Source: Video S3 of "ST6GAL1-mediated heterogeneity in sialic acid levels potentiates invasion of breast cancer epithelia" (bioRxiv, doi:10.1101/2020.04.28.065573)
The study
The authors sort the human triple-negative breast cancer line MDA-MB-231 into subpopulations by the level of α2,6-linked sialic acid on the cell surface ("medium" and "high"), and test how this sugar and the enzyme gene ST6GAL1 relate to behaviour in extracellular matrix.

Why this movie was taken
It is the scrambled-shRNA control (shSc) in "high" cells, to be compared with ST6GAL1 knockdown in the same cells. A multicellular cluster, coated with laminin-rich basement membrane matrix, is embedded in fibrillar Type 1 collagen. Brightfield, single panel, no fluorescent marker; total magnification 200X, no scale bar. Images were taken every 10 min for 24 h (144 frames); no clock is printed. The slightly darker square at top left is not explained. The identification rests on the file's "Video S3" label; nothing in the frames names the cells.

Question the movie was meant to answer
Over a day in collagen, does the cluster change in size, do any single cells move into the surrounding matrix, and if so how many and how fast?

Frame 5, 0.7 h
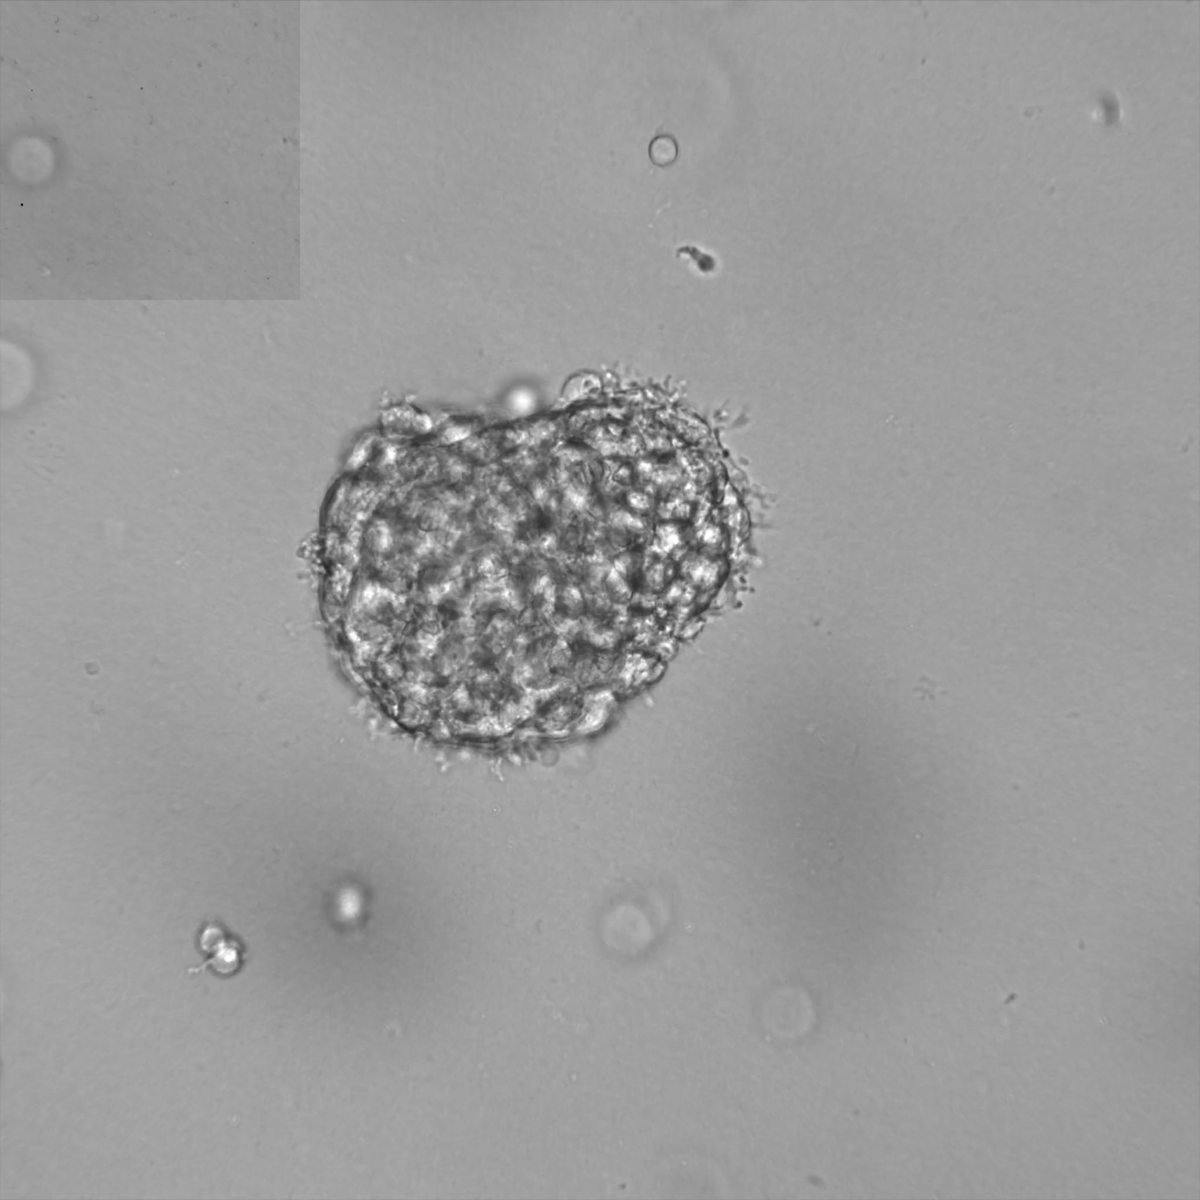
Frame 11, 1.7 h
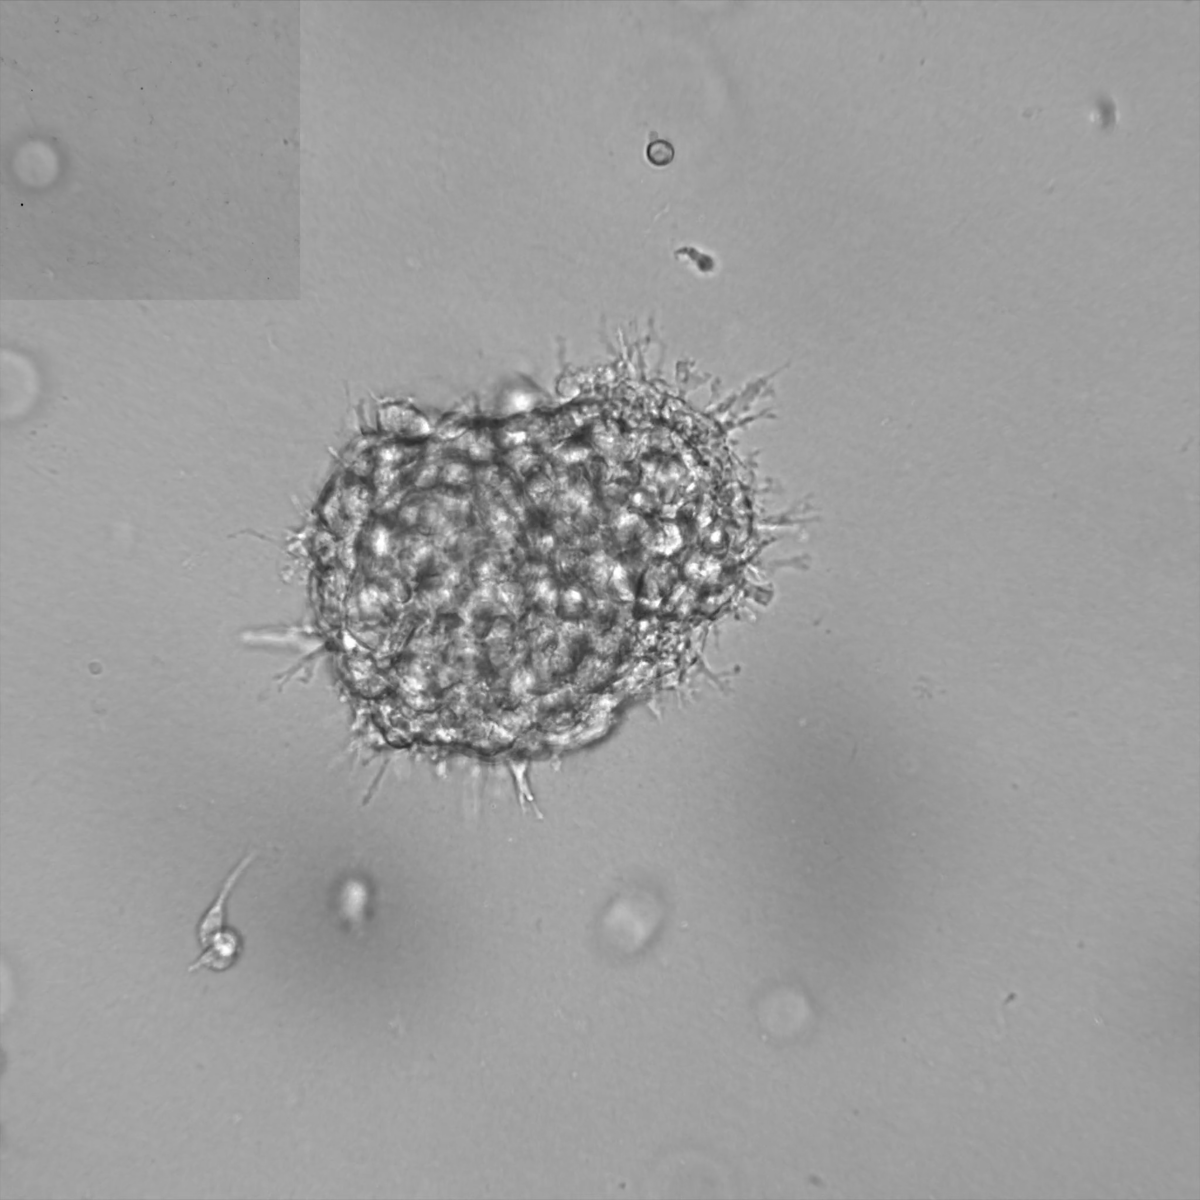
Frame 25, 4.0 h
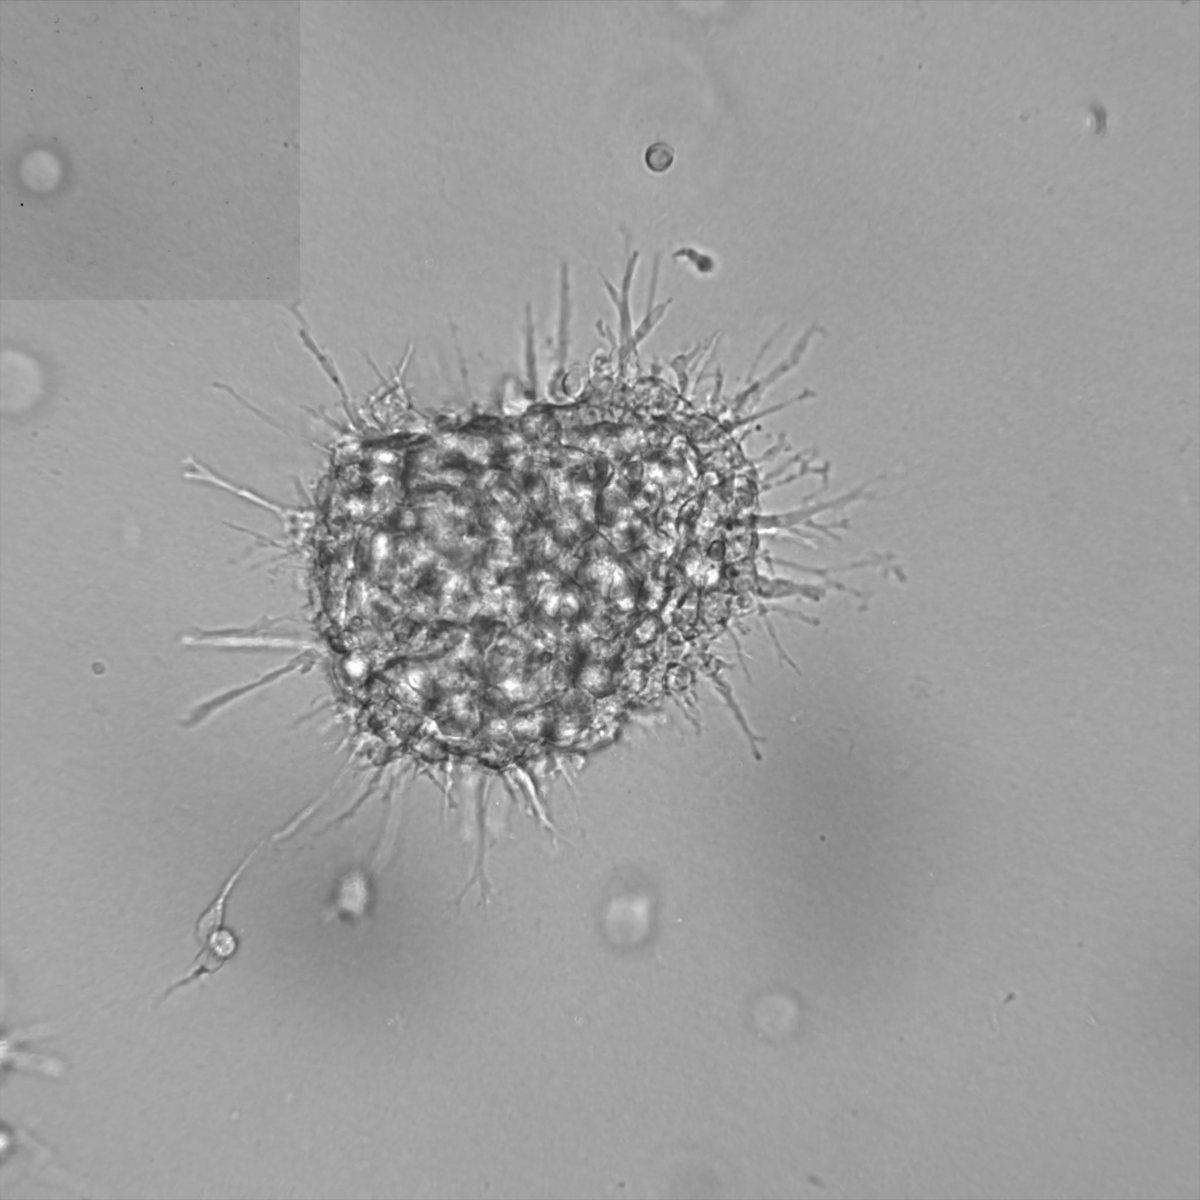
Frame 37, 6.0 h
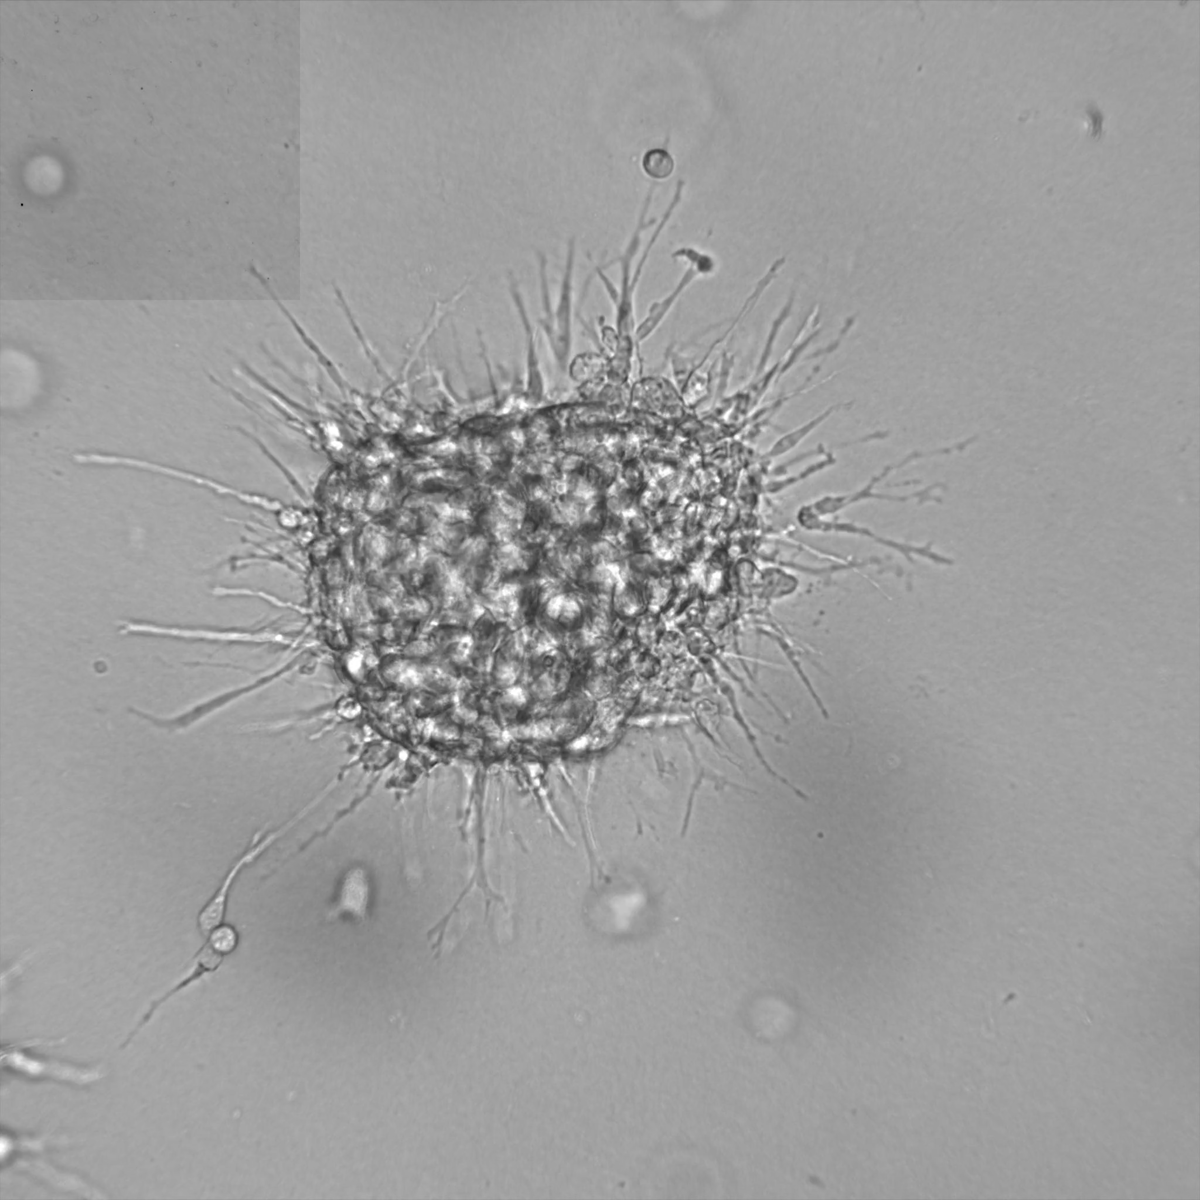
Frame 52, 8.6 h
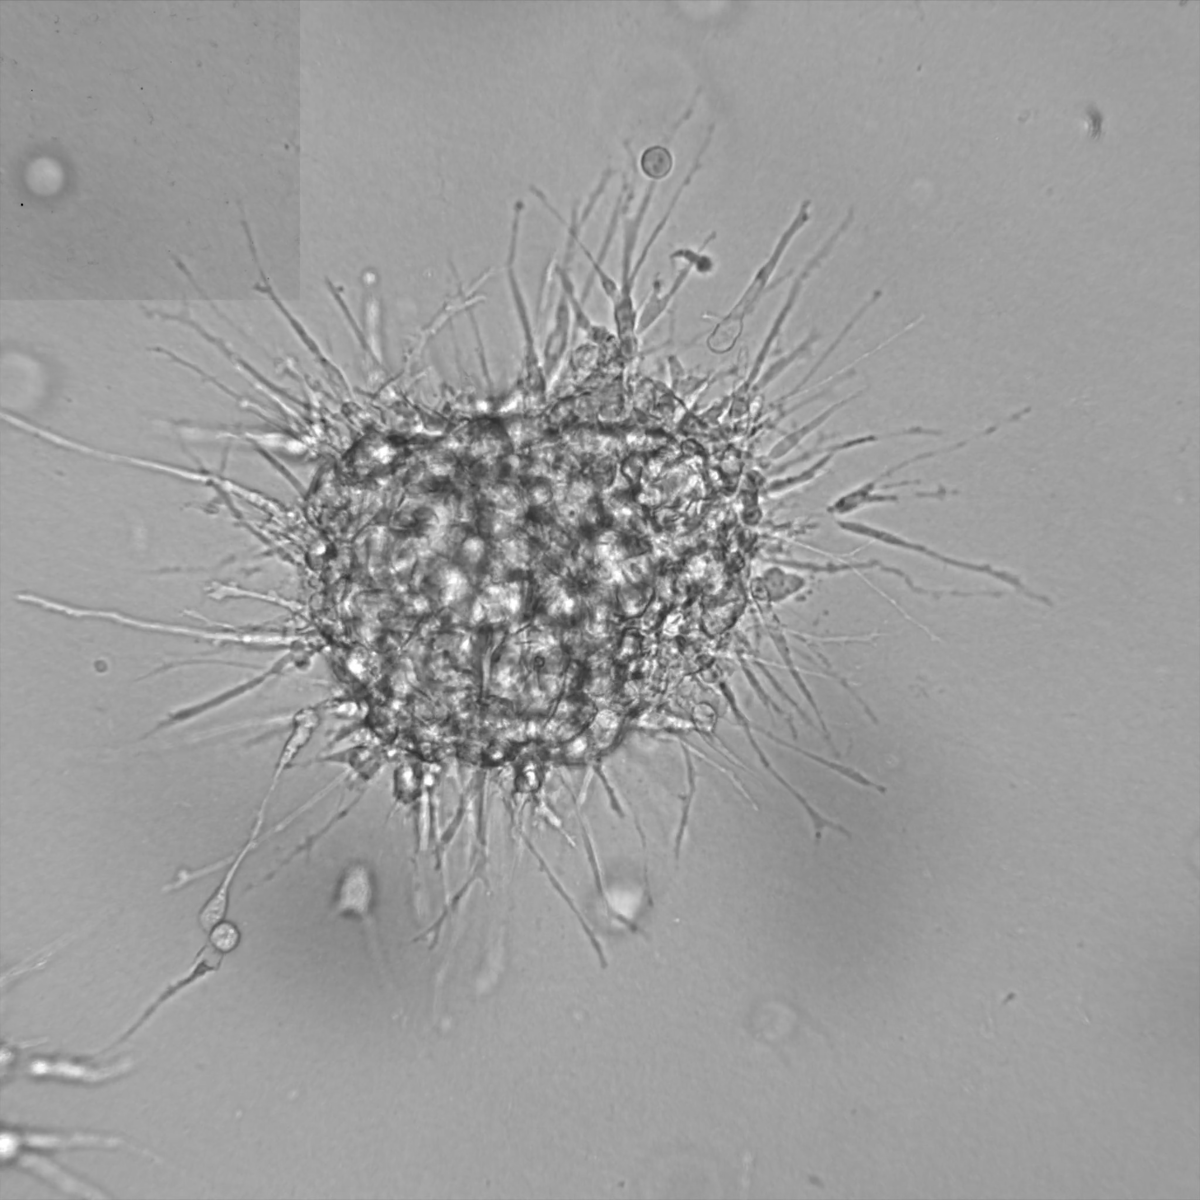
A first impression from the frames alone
The gel is drawn in and stops moving before cell bodies leave, and does not spring back. Frames: particles on several sides creep toward the cluster from about 1.7 h, while long processes extend and bodies stay in place. The movement nearly stops around 6 h, when the first body emerges, and the particles keep their new positions to 24 h although cells leave and some processes withdraw. Established: MDA-MB-231 cells can contract collagen. Inference: process-borne traction may condition the matrix first (tension, alignment or plastic rearrangement), with body transit following in a gel already remodelled. Displacements are only fractions of a cell diameter, so gel settling could contribute.

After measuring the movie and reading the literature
Cancer cluster reels in gel before cells leave
In one control movie a breast cancer cluster draws the surrounding collagen inward from all sides, mostly in the first six or seven hours and before most cells have left it; the gel then creeps slowly and does not move back, a sequence earlier spheroid studies have already described.

What cannot be tested comes first: there is no cell-free gel, no drug and no recoil test, so neither the cause of the gel movement nor its permanence is shown.

What is seen: in this one control movie the collagen around the cluster is drawn inward. Specks in the gel were told from camera dirt by an early stage jump. By 6 h, 99% of 69 well-tracked specks had moved inward, by a median of 7 px, as had 98% of 122 tiles. Stage drift is too small, about 1.7 px against 6.1 px radial. Magnification drift is unlikely, because specks close together differ several-fold.

The reader's timing needs changing. The pull is under way at half an hour, after a slight outward shift in frames 2-4. It is fastest at first, 2.7 px/h, and 70-74% is done by 6-6.5 h. One method gives a drop just after 6.5 h, the other a gentler slow-down to about 9 h. By eye, one body is at the margin at 5.3 h and one is clear of it by 6.7 h, while the gel still moves. "Mostly drawn in before most cells leave" holds; "stops before they leave" does not. None of 23 windows is net outward, though 3 of 29 full tracks fell back by more than a fifth.

Of three other movies, S4 (knockdown) repeats the inward field: 95% of 299 patches. S1 is weak. S2 does not show it; only 36% of its faint-speck tiles move inward. Both are crowded with other cells.

Cell traction is the best explanation, about 80%. Against it, the field converges inside the cluster but off its centre, and the profile with distance is flat by 6 h, so some gel settling may contribute. Nothing measured ties the pull to the processes rather than the cluster surface. Lasting rearrangement and a causal role in exit are untested: living cells may simply hold the gel.

The source paper does not report gel movement in Figs 3, 5 and 6, the searched text or the supplement. The biology is known. Kopanska and colleagues showed that collagen contraction precedes invasion and that relaxing tension reduces it; landmarks drawn towards MDA-MB-231 spheroids were tracked in 2026; lasting collagen strain was shown for MDA-MB-231 pairs.

One weak lead remains: the knockdown cluster pulled about 2.5 times faster in the first hour. It is one cluster against one, totals differ little, and S1 against S2 does not support it.

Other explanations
1. Gel settling, syneresis or thermal relaxation after casting: about 12% as main cause, possible as a minor part. For: decelerates from the start, shallow or flat profile, stage jump at the start. Against: converges on the cluster in two separate fields, decays with distance in S4. Deciding test (cell-free gel) unavailable.
2. Stage drift: rejected; common shift about 1.7 px against 6.1 px radial.
3. Focus or magnification drift: about 3%. Against: specks close together differ greatly, (1011,997) 1.7 px and (1006,1021) 11.6 px at frame 44. The former may lie on or near the glass (inference). The 3-speck farthest bin is the only hint for it.
4. Permanent rearrangement against elastic tension held by live cells: not separable here.
5. Elastocapillary pull (surface tension plus gel binding, PMC11069407) instead of, or with, process-borne traction: possible, not separable; it is counted inside the 80% as a cell-driven cause. Nothing measured ties the pull to the processes rather than to the cluster surface.

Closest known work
Nearest: PMC4896628 (opened), Kopanska 2016, section 'Cell-induced collagen contraction precedes invasion'. Same: spheroid in collagen, inward gel flow from the start, invasion 9-12 h later, flow largely stopped by 48 h with tension remaining; relaxing tension by cutting reduces invasion. Differs: CT26 cells; contraction there speeds up to about 30 h, here it is fastest at the start.
PMC13768457 (opened): MDA-MB-231 spheroids, tracked matrix landmarks moving centripetally, earliest where protrusions appear; different matrix, 4x, up to 92 h.
PMC7192581 (opened): spheroid contractility from collagen displacement.
PMC11069407 (opened): glioblastoma spheroids, gel drawn in before migration even while the spheroid expands.
PMC5635002 (opened): residual collagen strain after cytochalasin D between MDA-MB-231 pairs; the plasticity this movie cannot test.
PMC13639091 (opened): inward bead motion, pre-invasion contractility of fibroblast spheroids.
PMC10585335 (opened): lung cancer spheroids, invasion negatively correlated with collagen deformation.
Left as new: only the early-fast time course in these sorted cells (a minor variation), and the untested control/knockdown difference; no paper linking ST6GAL1 to gel contraction by clusters appeared in two searches (titles and openings only).

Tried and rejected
Whole-frame registration mixes camera dirt and sample; used only to find the jump in frames 1-3. The 'fixed' class of a check also moved inward (3.4 px at frame 37 in the main movie), so it was contaminated and is not a valid still control. The 31 'still' patches of a check are defined by not moving and prove nothing; dropped as a control. First automatic S4 sets caught mainly out-of-focus cells and camera dirt (21 features, median 1.2 px at frame 37); replaced by faint patches with fixed-pattern subtraction and that region excluded. The darker top-left square was excluded from most tracking. Lack of recoil as proof of plasticity: rejected. A sharp stop at 6 h: rejected.

